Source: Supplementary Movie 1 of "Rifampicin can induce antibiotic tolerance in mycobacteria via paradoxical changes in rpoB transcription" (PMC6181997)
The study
The authors examine how individual mycobacteria respond to rifampicin, an antibiotic that inhibits transcription by targeting RpoB, the β subunit of RNA polymerase. They use the model species Mycobacterium smegmatis for single-cell imaging.

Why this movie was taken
It follows a microcolony before and during drug exposure. The cells carry RpoB-mApple: the native rpoB gene is tagged at its C-terminal end with a red fluorescent protein, so red brightness reports the abundance of RpoB. Red fluorescence is overlaid on a grey transmitted-light image, in a single panel. Cells sit in a microfluidic chamber at 37 °C, perfused first with 7H9 medium and then, from about 8 h, with 7H9 plus 20 µg/ml rifampicin, a dose described as lethal to the bulk population. Labels in the frames give the medium ("7H9", later "7H9 +RIF20") and the time in hours, from 0 to 27 h. The interval between frames is not clearly stated. Scale bar 5 µm.

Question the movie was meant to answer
How do RpoB-mApple signal and growth of individual cells compare before and after rifampicin is added?

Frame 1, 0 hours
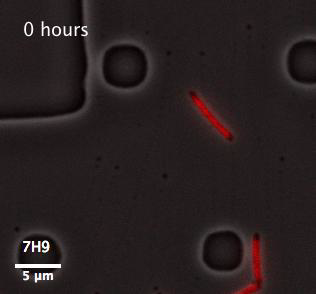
These Mycobacterium smegmatis rods are starting out drug-free in 7H9, each already well stocked with RNA polymerase. RpoB, the β subunit, helps form the enzyme's catalytic core, and rifampicin binds it next to the RNA exit path, blocking transcripts after the first two or three nucleotides. Because the tag sits on the native rpoB gene, RpoB-mApple reports how much of the drug's own target each cell holds, though not how much of it is actively transcribing.

The isolated rod is about 7 µm long, and its RpoB signal runs along most of the body but leaves short dark tips. That fits polymerase bound to the nucleoid, which in mycobacteria usually stops short of the poles, where new cell wall is inserted. Near the round chamber pillar, two rods meet end to end at a sharp angle, probably sisters left in a V by the abrupt snapping separation typical of mycobacteria; a single frame cannot confirm this.

Mycobacterial sisters often differ in growth rate and size because their poles are of different ages. The experiment asks whether cells also differ in RpoB level and in growth once rifampicin arrives. Growth itself cannot yet be judged; these few founders set the baseline.

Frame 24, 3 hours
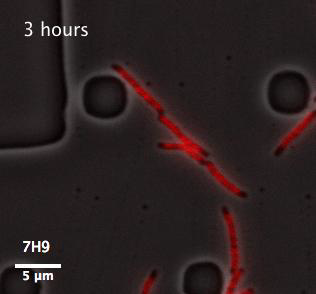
The isolated founder has gone through nearly two rounds of growth and division in drug-free medium. Its roughly 7 µm body has become about 25 µm of combined cell length. The rod first elongated, and a gap in RpoB opened near midcell, consistent with sister nucleoids moving apart before septation. It then split into a longer and a shorter daughter, whose new poles slid past each other as both kept lengthening. Each daughter later developed its own midcell gap, now an offset junction, so there are probably four cells, although the septa themselves are not resolved.

RpoB-mApple stays broadly similar along these bodies despite the nearly fourfold growth. New RpoB must therefore be made roughly in step with growth, or dilution would have dimmed the cells. The brighter patch where sisters overlap is probably summed signal rather than enrichment. The unequal daughters fit the asymmetric growth and division known in mycobacteria, but they show no obvious difference in RpoB so far.

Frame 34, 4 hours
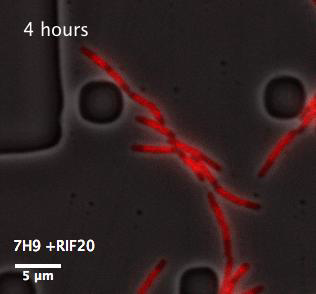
The microcolony grew exponentially until rifampicin arrived, and the cells show no response to the drug yet. The medium label changes to 7H9 plus rifampicin late in the 4 h frames, whereas the study gives 8 h as the start of exposure, so the frame clock probably runs fast.

Before the switch, the offset junctions seen at 3 h opened into free poles that slid past each other, supporting the count of four separate cells. The cell beside the pillar lengthened from about 7 to 12 µm, and the founder's whole progeny doubled roughly every 2 h by this clock. Published M. smegmatis interdivision times are longer, averaging 3.6 h in one study (PMC6978421). Frames taken every 15 min, as in the study's companion movie, would put the drug near 8 h and the doubling time near 3 h. The pillar cell also opened a new RpoB gap near midcell while still drug-free, probably as its nucleoids separated.

RpoB-mApple remains similar among these cells, so its supply kept up with growth. The first drug-labelled moments say little about inhibition: rifampicin must first enter through the waxy envelope, and existing transcripts and proteins can carry growth briefly after RNA synthesis is blocked.

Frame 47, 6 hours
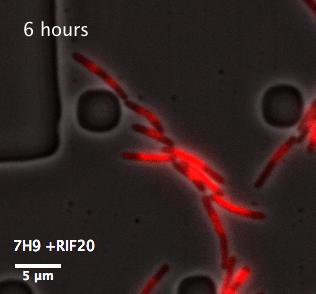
Rifampicin has sharply slowed growth within about two hours, and sister cells that held similar amounts of RpoB now diverge. Free poles advance by only about 1 µm, whereas before the drug cells nearly doubled over this time; stored transcripts and proteins probably support this remainder.

At 5 h RpoB-mApple is still fairly even. Around 6 h it rises steadily in the central cells, including the free ends of two cells that lie in a single layer, so overlap no longer explains their brightness. The cells beside the pillar and the isolated neighbour dim instead. Opposite trends make a general imaging or fluorophore-maturation effect unlikely. The bright cells are probably making more RpoB through residual rpoB transcription. In M. smegmatis the rpoB-rpoC operon has two promoters, and inhibiting the first with subinhibitory rifampicin releases the stronger second one (PMC7242378). With so little growth, the others probably lose signal through turnover or bleaching more than dilution.

RpoB also retreats from the poles, perhaps because nucleoids are compacting. Extra drug target might offer tolerance, but bright cells show no clear growth advantage yet.

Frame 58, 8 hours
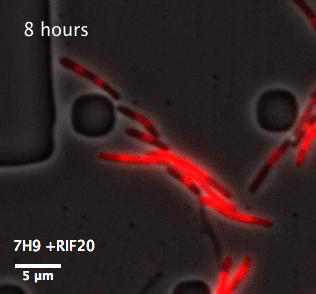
Rifampicin is now sorting these cells into different fates: two lyse, several stall, and those accumulating RpoB resume elongation. The cell below the central cluster loses nearly all its RpoB-mApple within about a frame or two near 7 h, leaving a thin, dark husk with a faint speckled haze beside it. That is too abrupt for turnover or bleaching, so its envelope probably ruptured and spilled cytoplasm. A second cell, near the lower pillar, empties the same way later. Neither was among the brightest; wall repair may have failed once transcription stopped.

The bright cluster's outer poles spread about 3.5 µm farther apart, although sliding may contribute. Dim cells beside the pillar and across the chamber keep their length, with RpoB shrinking into patches, probably on condensed nucleoids. So a growth advantage absent at 6 h is now emerging. Extra RpoB may preserve transcription, or bright cells may simply contain less drug, allowing both RpoB synthesis and growth.

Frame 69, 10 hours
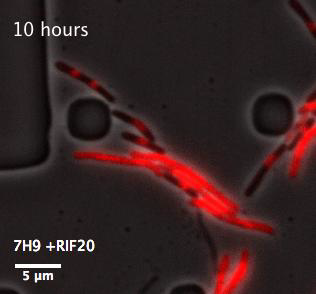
The cells rich in RpoB keep elongating six hours into rifampicin, so the recovery seen at 8 h is lasting, not a brief use of leftover transcripts. The cluster's pole nearest the pillar advances steadily by about 2 µm, the opposite pole by less than 1 µm, and an inner cell end slides about 2 µm along its neighbour. Unequal extension would fit mycobacterial polar growth, but sliding contributes, and cell divisions are not resolved. Expansion remains far slower than before the drug.

RpoB-mApple now reaches nearly to the growing tips, reversing the earlier retreat; perhaps surplus RpoB is no longer confined to DNA. Dim cells keep their length, and the one above the pillar now concentrates RpoB into two compact foci.

A dim, patchy cell lies directly against bright, growing ones, so differing drug exposure in the medium is an unlikely cause. Differences inside the cells, in RpoB supply, drug uptake or efflux, remain possible. No further cell visibly lyses.

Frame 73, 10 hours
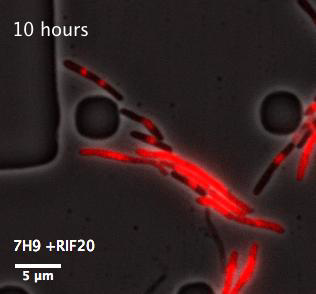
The cells rich in RpoB keep elongating slowly while their dim neighbours stay arrested, so the split in fates holds within this same clock hour. Measured against the pillars, since the whole field drifts, the paired bright cells below the cluster push their tips about 0.5 µm toward it. The bright cell by the far pillar extends a similar distance, and so does one end inside the cluster. The cluster's outermost poles barely move. The cells at the edges share no sliding contact with the cluster, which strengthens the case for real growth there, probably by wall insertion at the poles.

The dim cells keep their length and their compact RpoB patches, consistent with too little transcription to sustain growth. Those patches look tighter now, but sharper focus could account for that. No cell visibly lyses or divides, and the drained husk persists, so its wall outlasts its lost contents.

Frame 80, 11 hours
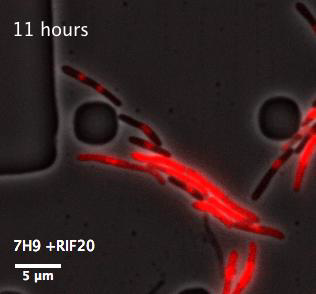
Elongation is continuing after about seven hours in rifampicin, but the cells rich in RpoB no longer behave alike. Relative to the pillars, the inner end of the cluster nearest the outlying tip advances about 1 µm, and the opposite inner end moves about 0.5 µm the other way. The paired cells below extend their tips about 0.7 µm. Free tips lengthening alongside the cluster favour wall insertion there, although sliding can still contribute inside it.

The two outermost cluster cells barely extend and grow dimmer, with RpoB-mApple re-forming brighter patches midway along them, probably on nucleoids. Their high RpoB may therefore be transient. The advancing tips of the paired cells also darken, perhaps because new polar cytoplasm forms beyond the nucleoid. Foci in arrested cells fade slightly too, so bleaching or focus may add to the dimming, while saturation could hide changes in the cluster's core.

Dim cells keep their length, and no cell visibly lyses or divides.

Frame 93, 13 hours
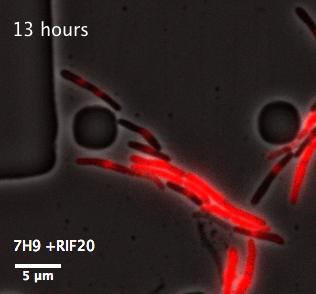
A cell rich in RpoB now lyses, so abundant drug target does not guarantee survival. It lay along the cluster's lower edge and stayed bright until late in the 12 h frames. It then lost nearly all its RpoB-mApple by the first 13 h frames, leaving a dark husk and a speckled haze. This sudden emptying again points to envelope rupture. Its free end had apparently been advancing, so slow growth may have outpaced wall repair, but the cause is not visible. The lysis weakens my 8 h hint that rupture strikes only cells of lower RpoB.

The other bright cells keep elongating about nine hours into rifampicin. The tip beside the outlying pole, the far-pillar cell and the paired cells each advance roughly 0.6–1.2 µm. Near the far pillar, a fainter cell end emerges by about 2 µm, through growth or sliding.

The two outermost cluster cells dim further without extending, supporting the idea that high RpoB is transient there. Arrested cells keep their length, and no division is resolved.

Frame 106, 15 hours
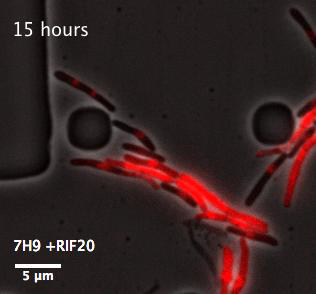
The surviving RpoB-rich cells are still elongating about 11 hours into rifampicin, but more slowly and unevenly, and several are losing RpoB. Measured against the pillars, one inner cluster end advances about 2 µm along the outlying cell, although that cell's own RpoB patch blurs the tip. The fainter end by the far pillar emerges by roughly another 0.7 µm, whereas the far-pillar cell and the paired cells manage only about 0.2–0.3 µm.

RpoB-mApple dims gradually in the right-hand paired cell, the far-pillar cell and the upper inner cell of the cluster. That inner cell was among the brightest at 11 h; it now keeps its tip in place, darkens at the pole and retains a central patch, so it is becoming like the arrested cells beside it. The small foci in arrested cells fade less, so bleaching alone is an unlikely cause. RpoB production has probably fallen below turnover plus dilution as the initial induction relaxes.

The outlying cluster cells do not lengthen, and their poles darken further, so they too resemble the arrested cells. A bright end bends out toward the lysed cell's husk, probably pushed by growing neighbours. No new lysis or division is resolved.

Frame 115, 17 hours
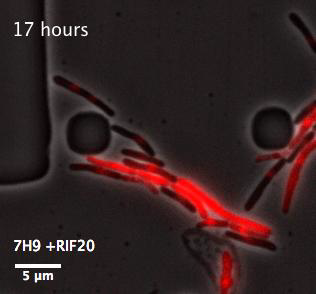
Another RpoB-containing cell dies abruptly while others in the cluster keep growing about 13 hours into rifampicin. The right-hand paired cell loses nearly all its RpoB-mApple during the 16 h frames, from one frame to the next, leaving a pale husk; this fourth visible lysis again points to envelope rupture. Its RpoB had been declining and its tip had nearly stalled, so failing transcription may have preceded wall failure, although other dimming cells remain intact.

In contrast, the brightest inner cluster end advances roughly 1.5–2 µm and emerges as a free tip beneath the pillar. At the other end, a bright tip gains about 0.5 µm alongside a stationary, arrested cell, favouring continued polar growth, though sliding may contribute.

The far-pillar cell barely advances and dims further. The end bent toward the husk also darkens, keeping a central patch where overlap may add signal. These losses suggest the RpoB surplus is fading in some cells. No division is resolved.

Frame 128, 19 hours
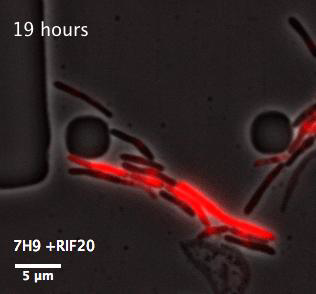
Lysis keeps removing RpoB-containing cells about 15 hours into rifampicin, while a few inner cluster cells stay bright and keep advancing. The remaining paired cell empties abruptly late in the 18 h frames, and the far-pillar cell follows around 19 h. Both leave dark husks, making six visible lyses. The far-pillar cell had dimmed and stalled first, but the paired cell was still bright just before it burst. Declining RpoB therefore does not reliably precede rupture, which again suggests that wall integrity can fail whatever the target supply.

Beneath the near pillar, the bright tip advances about 2 µm, drawing level with the stationary pole of the arrested outlying cell. A dimmer gap opens behind this bright segment, so sliding or an unresolved division may contribute alongside polar growth. The opposite cluster tip gains about 0.5 µm.

Arrested cells do not lengthen. Their RpoB foci fade and blur, perhaps through slow turnover, although a focus change could add to this.

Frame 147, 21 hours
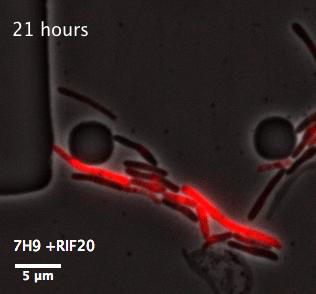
One RpoB-rich cell beneath the near pillar keeps elongating about 17 hours into rifampicin, and this is now the clearest case of real growth rather than sliding. Its rear end holds its position relative to the pillar while its tip advances about 2.5 µm past the arrested outlying cell and reaches the chamber wall. The body therefore lengthens from roughly 6.5 to 9 µm, probably by wall insertion mainly at the leading pole. The boundary behind it sharpens, consistent with a completed division, although septation itself is not resolved.

The bacteria immediately behind lose RpoB-mApple gradually, too slowly for the sudden emptying seen at lysis; turnover probably now exceeds synthesis there. A neighbouring inner end also dims, whereas the elongating cell stays bright, so sustained RpoB supply and growth remain associated without showing which drives the other.

The opposite cluster tip gains at most about 0.3 µm. Arrested cells keep their length, the far-pillar husk finishes losing its signal, and no new lysis is apparent.

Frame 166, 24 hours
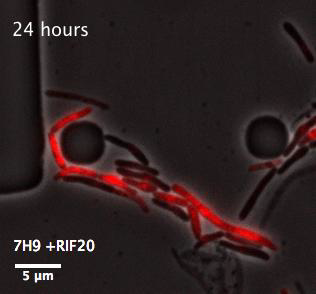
One RpoB-rich lineage beneath the near pillar is now growing and apparently dividing about 20 hours into rifampicin. Its combined length rises from about 9 to 16 µm, a doubling time near 3.5 h by the frame clock, still slower than the roughly 2 h before the drug. At 22 h the body bends sharply near its middle, and at 23 h the front half kinks again against the wall. These sudden hinges fit mycobacterial V-snapping after septation, although confinement also helps bend the chain. A gap opens in the rear half too, so there are probably three or four cells.

RpoB-mApple in the lineage dips by about a quarter until 23 h, consistent with dilution briefly outpacing synthesis, then partly recovers by 24 h while growth continues; it stays above that of arrested cells throughout. Continued RpoB synthesis, and so sustained transcription, is implied, through surplus target, lower internal drug or possibly a resistance mutation.

The leading tip rounds the pillar and tilts an arrested neighbour that keeps its length. The opposite cluster barely extends and dims; no new lysis is apparent.

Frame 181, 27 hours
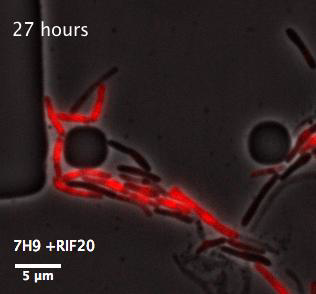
The fast-recovering lineage beneath the near pillar is multiplying about 23 hours into rifampicin, while lysis still claims cells in the neighbouring cluster. Its combined length rises from about 17 to nearly 30 µm, a doubling time near 3 h by the frame clock, though crowding makes the last lengths approximate. A new pole emerges at the hinge between the lineage's front and rear halves and lengthens by several µm, curling beneath the arrested outlying cell, though sliding may contribute. Around 26 h the cell along the pillar hinges near its middle, then the leading cell snaps into a V, levering aside an arrested neighbour that keeps its length. These are probably further divisions.

RpoB-mApple in the lineage brightens around 25 h and ends near its 24 h level, so synthesis must largely match growth. Resistance and induced tolerance remain indistinguishable here.

The end bent toward the husk, already dim, empties by 25 h. Late in the 26 h frames the bright outer cluster end abruptly becomes a husk with speckled debris, making eight visible lyses. Some inner cluster cells that had faded brighten again from about 26 h, while arrested cells stay dark; they may be accumulating RpoB once more, although overlap could add signal. At the field's edge, another RpoB-rich cell advances into view, through growth or pushing.

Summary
Rifampicin binds RpoB, the β subunit of RNA polymerase, and blocks RNA synthesis, so growth should fail as transcripts and proteins run out. Before the drug, *M. smegmatis* cells doubled roughly every 2 h by the frame clock, and their RpoB-mApple stayed similar because synthesis kept pace with growth. The medium label changes to rifampicin near 4 h on that clock. Growth had slowed sharply by 6 h, and initially similar cells diverged. Some accumulated RpoB, probably through residual rpoB transcription, and were elongating slowly again by 8 h. Others stopped growing while their RpoB shrank into patches and faded, yet they stayed intact to 27 h. About eight cells lysed between 7 and 27 h, several of them RpoB-rich. In most survivors the RpoB surplus later declined and growth stopped, although some inner cells brightened again after 26 h. One lineage beneath the near pillar kept its RpoB high and grew from about 6.5 to 9 µm (19–21 h), then to nearly 30 µm by 27 h. Its doubling time shortened from about 5 h to about 3 h, with V-shaped hinges suggesting divisions.

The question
The movie answers this partly. Before rifampicin, RpoB-mApple is similar among cells and growth is fast (0–4 h). Afterwards both become strongly heterogeneous: by 8 h bright, elongating cells lie against dim, non-growing ones, and the contrast persists at 11 and 19 h. Sustained growth at 19–27 h occurs in an RpoB-rich lineage, whereas dim cells never visibly lengthen. High RpoB is not sufficient, because bright cells also stalled or lysed. The movie shows association, not cause: lower internal drug or resistance could raise both RpoB and growth. Few founders, overlapping cells, sliding, drift and saturation of the brightest cells limit measurement. The 4 h label conflicts with the stated 8 h switch. Frames taken every 15 min, as in the study's companion movie, would resolve this and give a pre-drug doubling near 3 h, closer to published *M. smegmatis* interdivision times (PMC6978421). The clock hours here are therefore probably too short by about 1.7-fold, which does not change the order of events.

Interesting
First, RpoB-rich cells lyse abruptly, including one near 13 h and a cluster end late in the 26 h frames. Uneven recovery of transcription may let growth outpace wall repair. The sudden emptying is clear; the mechanism is a guess. Membrane-integrity dyes with fluorescent wall precursors could test it.

Second, one lineage resumes multiplying while neighbouring bright cells lose RpoB. It could carry a resistance mutation or sustain induced tolerance. In *M. smegmatis*, inhibiting one rpoB-rpoC promoter with low rifampicin releases a stronger one and raises tolerance (PMC7242378), and in the companion movie the rpoB promoter reporter is brightest in the same cells as RpoB. I am confident the lineage recovers, but not why. Recovering it, sequencing rpoB and re-challenging its descendants after drug-free growth would separate these.

Third, RpoB gathers into patches in arrested cells but reaches nearly to the tips of growing ones (8–11 h). This may reflect nucleoid compaction in the former and surplus RpoB off the DNA in the latter. In the companion movie dim cells also hold RpoB in patches while a promoter reporter stays even, so focus alone is an unlikely cause. The patterns are fairly clear, their meaning uncertain. A nucleoid marker, single-molecule tracking and a nascent-RNA reporter could test this, and drug washout would show whether arrested cells are alive.

